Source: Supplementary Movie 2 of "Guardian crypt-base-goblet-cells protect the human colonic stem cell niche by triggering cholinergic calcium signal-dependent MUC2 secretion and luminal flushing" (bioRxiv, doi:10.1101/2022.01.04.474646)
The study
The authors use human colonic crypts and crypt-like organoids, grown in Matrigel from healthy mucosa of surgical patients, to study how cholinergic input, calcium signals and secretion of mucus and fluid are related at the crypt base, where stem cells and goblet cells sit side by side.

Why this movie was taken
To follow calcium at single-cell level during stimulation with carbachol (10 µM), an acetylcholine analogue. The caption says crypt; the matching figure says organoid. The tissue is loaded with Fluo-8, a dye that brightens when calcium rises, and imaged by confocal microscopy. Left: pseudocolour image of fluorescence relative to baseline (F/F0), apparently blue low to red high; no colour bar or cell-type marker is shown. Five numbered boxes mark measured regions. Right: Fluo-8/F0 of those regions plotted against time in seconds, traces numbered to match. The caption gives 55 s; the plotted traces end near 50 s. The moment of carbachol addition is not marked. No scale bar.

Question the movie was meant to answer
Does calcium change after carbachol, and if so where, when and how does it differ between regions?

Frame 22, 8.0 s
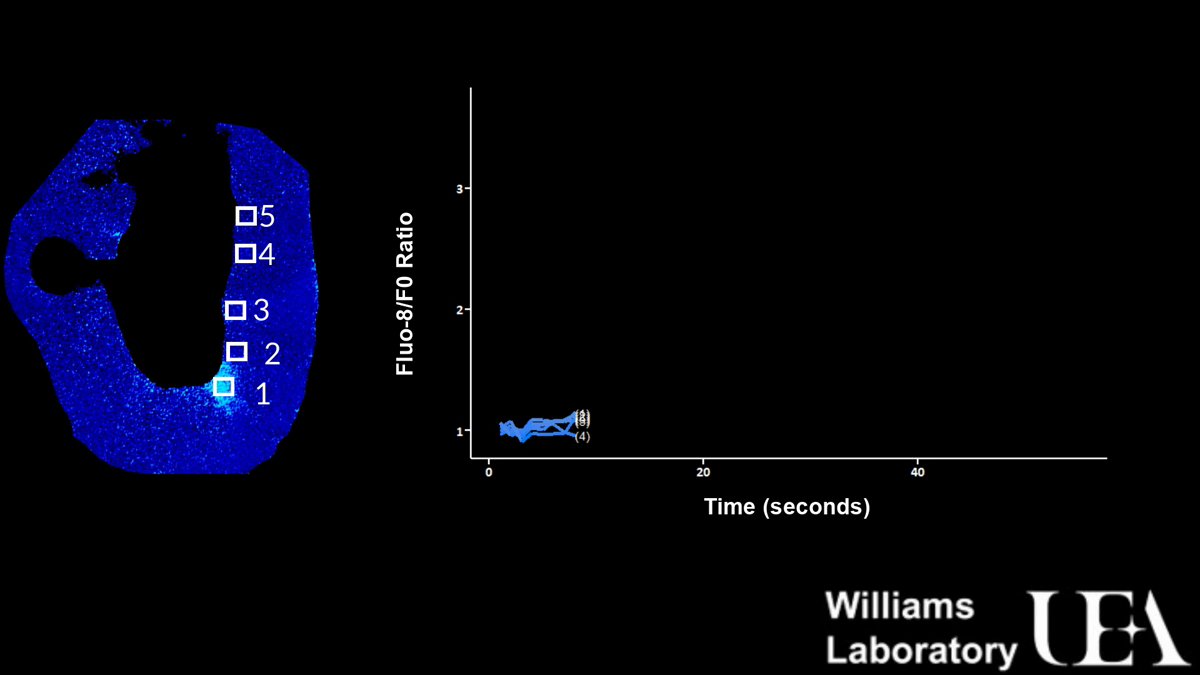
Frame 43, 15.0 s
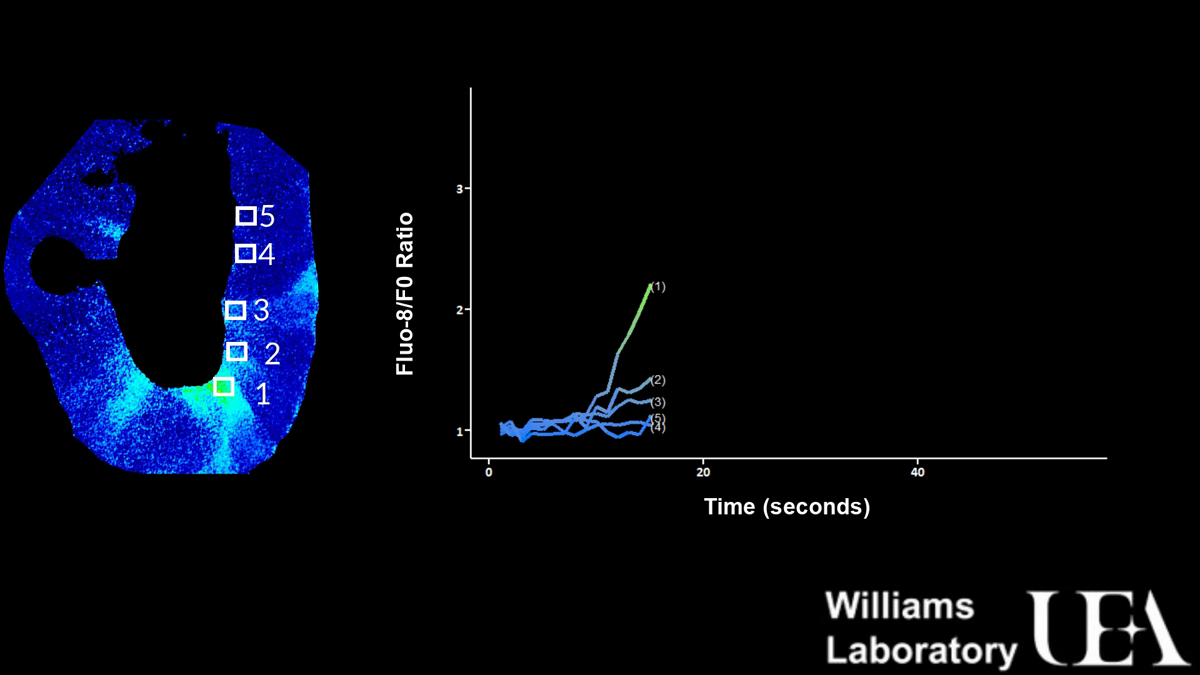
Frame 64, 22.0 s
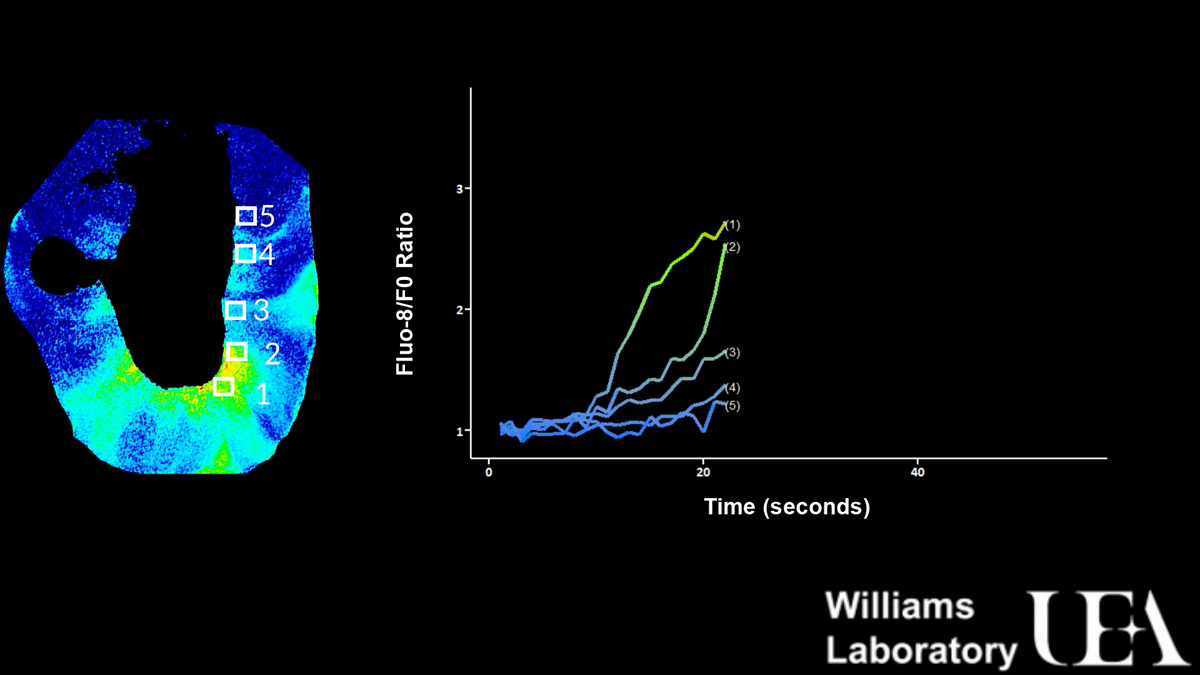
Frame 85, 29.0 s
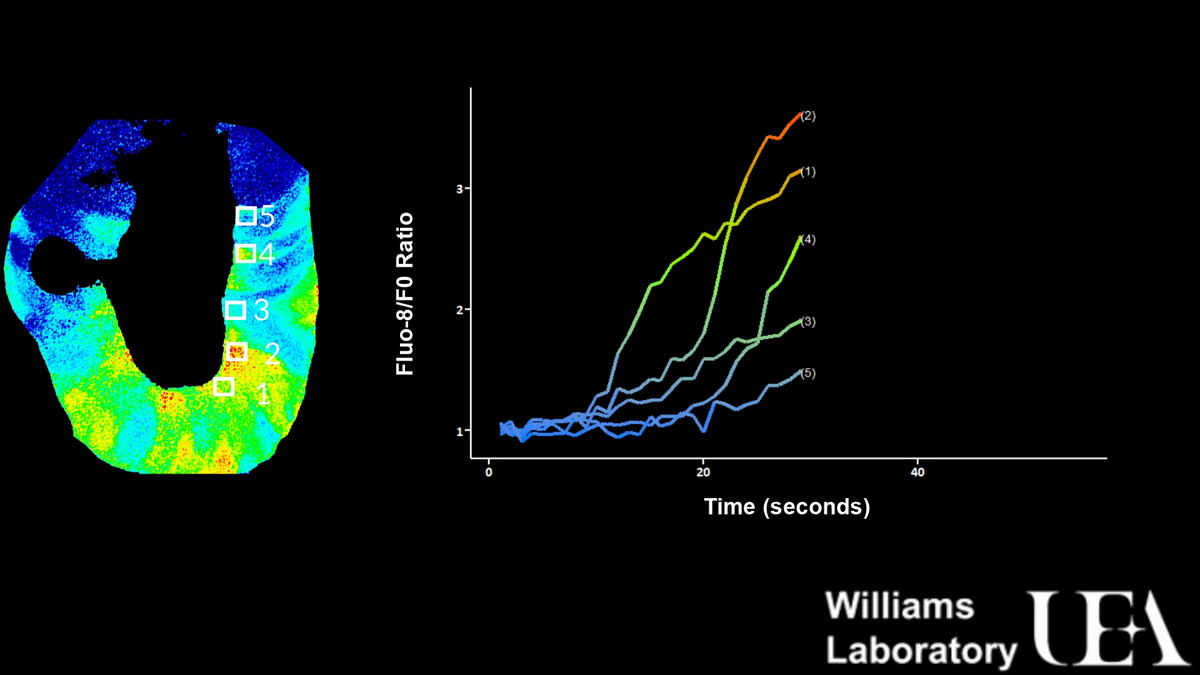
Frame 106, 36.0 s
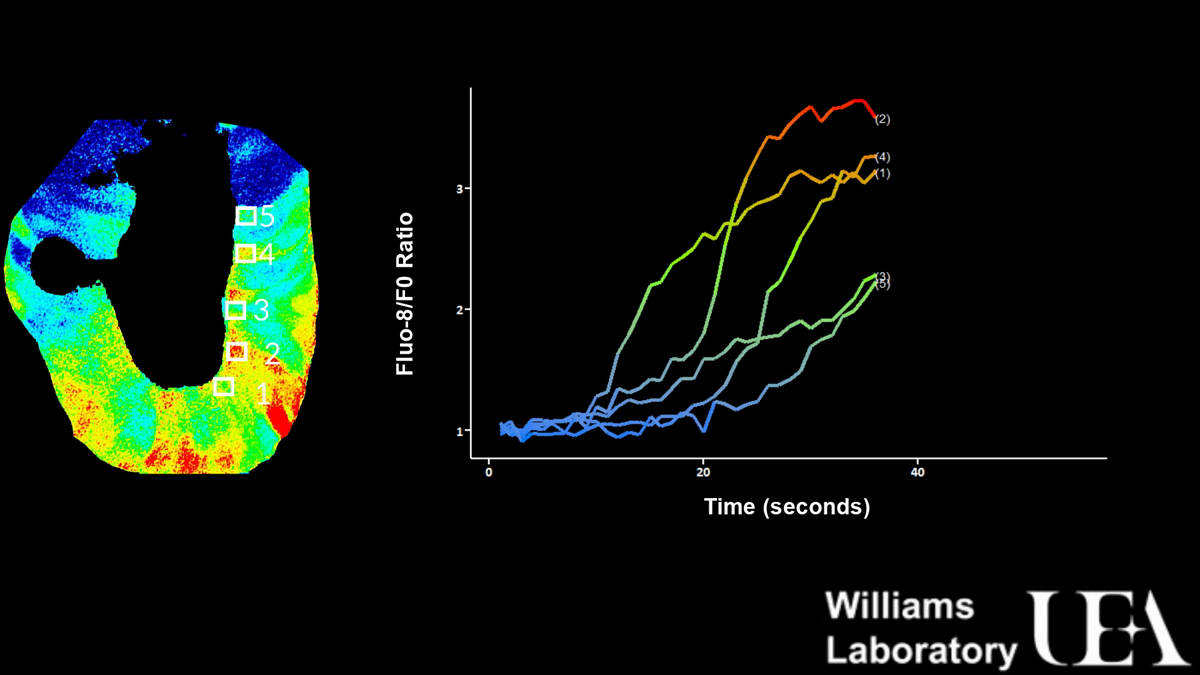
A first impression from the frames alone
One wedge-shaped domain responds from basal to apical, opposite in polarity to the cells near region 1. Frames: from 10.7-12 s this wedge brightens at its basal edge and extends toward the lumen over about 10 s. Its basal tip is still the brightest part at 29-33 s, while the tissue on its luminal side stays much lower. Near region 1 the signal runs the other way, from apex to base. Knowledge: muscarinic calcium waves in polarised secretory cells usually start apically, so a basal start is unusual. Inference: this may be a different cell type, such as an enteroendocrine or tuft cell with a broad base and thin apex, or a cell in which basal calcium entry or basal receptors dominate. An oblique cut through a cell whose apex is out of plane would look similar. The later saturating wedge near region 1 is a different site and should not be pooled with this one.

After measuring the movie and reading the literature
An isolated basal calcium start, probably section geometry
At one spot in the wall of one human colon organoid, calcium rose at the outer edge about 10 s before the middle of the wall, but only one of three cells traced there rises clearly outside first, and this may be the lower end of cells triggered outside the imaged plane.

The test that would settle this, a second focal plane, does not exist for this recording, and the feature was not found in the one other movie able to show it (Movie 3).

When carbachol reaches this colonic organoid, calcium rises first beside the lumen near box 1 and runs from apex to base, from about 7 to 15 s. This is the usual order: 24 of 32 wall sectors are apical-first. The first reader noticed a patch on the right wall that seems to run the other way.

The patch is real. Its outer edge crosses F/F0 1.25 at a median of 12 s, mid-wall at 22 s, and the luminal edge above box 3 at 17 s. It is deep and sustained, and absent at a control row. It is not the only one: 4 of 32 sectors are basal-first, in two separate stretches.

The description is too strong. The luminal end also rises before the middle, so two fronts meet rather than one crossing the cell. The authors stained this same organoid, and their map, registered by hand to about half a cell, puts three OLFM4-annotated cells under the wedge. Traced along those outlines, only the uppermost is base-first at low thresholds; it stays so at every shift at 1.25. The other two rise nearly together, apex slightly ahead. The answer depends on threshold: at F/F0 2.0 all three are base-first, and by half-maximum the uppermost cell is apex-first.

A lone enteroendocrine or tuft cell is therefore unlikely, though those markers were not stained here. Calcium entry at the base is also unlikely, since crypt responses persist in calcium-free medium, but that test does not resolve poles.

I favour section geometry, at about 60%: tilted cells seen at their lower ends, with apices triggered out of plane. This is inferred. The main rival, about 20%, is real two-pole initiation in a stem cell. The paper labels InsP3R2, ryanodine receptors and TPC2 basally, which makes it possible but does not test it. Image processing is a smaller concern: the images were noise-subtracted and raw data are unavailable.

The wedge can be seen in Fig. 2g at 17 and 23 s, but only the apical site is arrowed and every plotted region lies at the lumen. The text describes an apical path. The nearest outside paper opened, on salivary acini, also reports apical initiation. What remains is one displayed, undescribed exception in one organoid, firm in one cell, with its cause unknown.

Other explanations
1. True basal or two-pole initiation inside a stem cell, about 20%. Counts: 1 of 3 traced cells, one organoid. For: robust to shifts; InsP3R2, RyRs and TPC2 are labelled basally in crypts and largely so in organoids. Against: 24 of 32 sectors apical-first, 0 of 1 other movies, apex-first by half-maximum in that cell. Untested: mechanism.

2. Basal calcium entry, about 3%. Against: carbachol responses were not significantly reduced with EGTA (Fig. 3e). That is crypt-level Fura-2, not pole-resolved, so it does not test this wedge.

3. Enteroendocrine or tuft cell, about 5%. Against: outlines there are annotated OLFM4+; the paper reports low M3 receptor in CGA+ and ChAT+ cells. CGA and tuft markers were not stained in this organoid, so not excluded.

4. Ratio or processing artefact, about 8%. Images were 'noise subtracted' using the first 10 frames, details unstated; raw fluorescence is unavailable. Against: deep, sustained, graded signal absent at the control row; the wedge is bright in the Fluo-8 image.

5. Relay from basal neighbours or earlier local drug arrival, about 4%. In-plane neighbouring basal tissue rises later (16-23 s), against an in-plane relay. Drug arrival is untested; the addition time is unmarked.

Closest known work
Nearest, opened: source preprint 10.1101/2022.01.04.474646. Same organoid; reports apical initiation, and basal InsP3R2, RyR and TPC2. Left over: one displayed, undescribed basal-first site.
PMC8352588 (opened, passages): mouse salivary acini in vivo; nerve-evoked signals start apically and fall to about 25-30% basally. Different tissue; no basal start in the passages read.
PMC11082751 (opened, passages): carbachol and Fura-2 in mouse small-intestinal organoids, one region per cell; no pole-resolved timing in the passages read.
PMC8305080 and PMC2887489 (not opened, abstracts only): acetylcholine oscillations in pancreatic slices; basal and lateral STIM1 in acinar cells.
The earlier crypt papers cited by the source (refs 9, 22, 25, 39) were not found in the open set. Ten word-matching searches are a weak basis for absence.

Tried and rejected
A standard jet inversion fitted poorly (mean colour distance up to 51) and was replaced; the new fit still has a mean distance of 15-19 in late frames, so late amplitudes are weakest. Straight rows exaggerate the reversal because cells curve; cell-outline axes were added and tested with shifts of 5 and 10 px and four thresholds, which reduced the claim from the whole wedge to 1 of 3 cells. Single-cell reading rejected by width and map. Edge motion rejected by depth profile and control row. Splicing rejected: only a threefold display repeat. Movie 3 sector test found no comparable wedge.

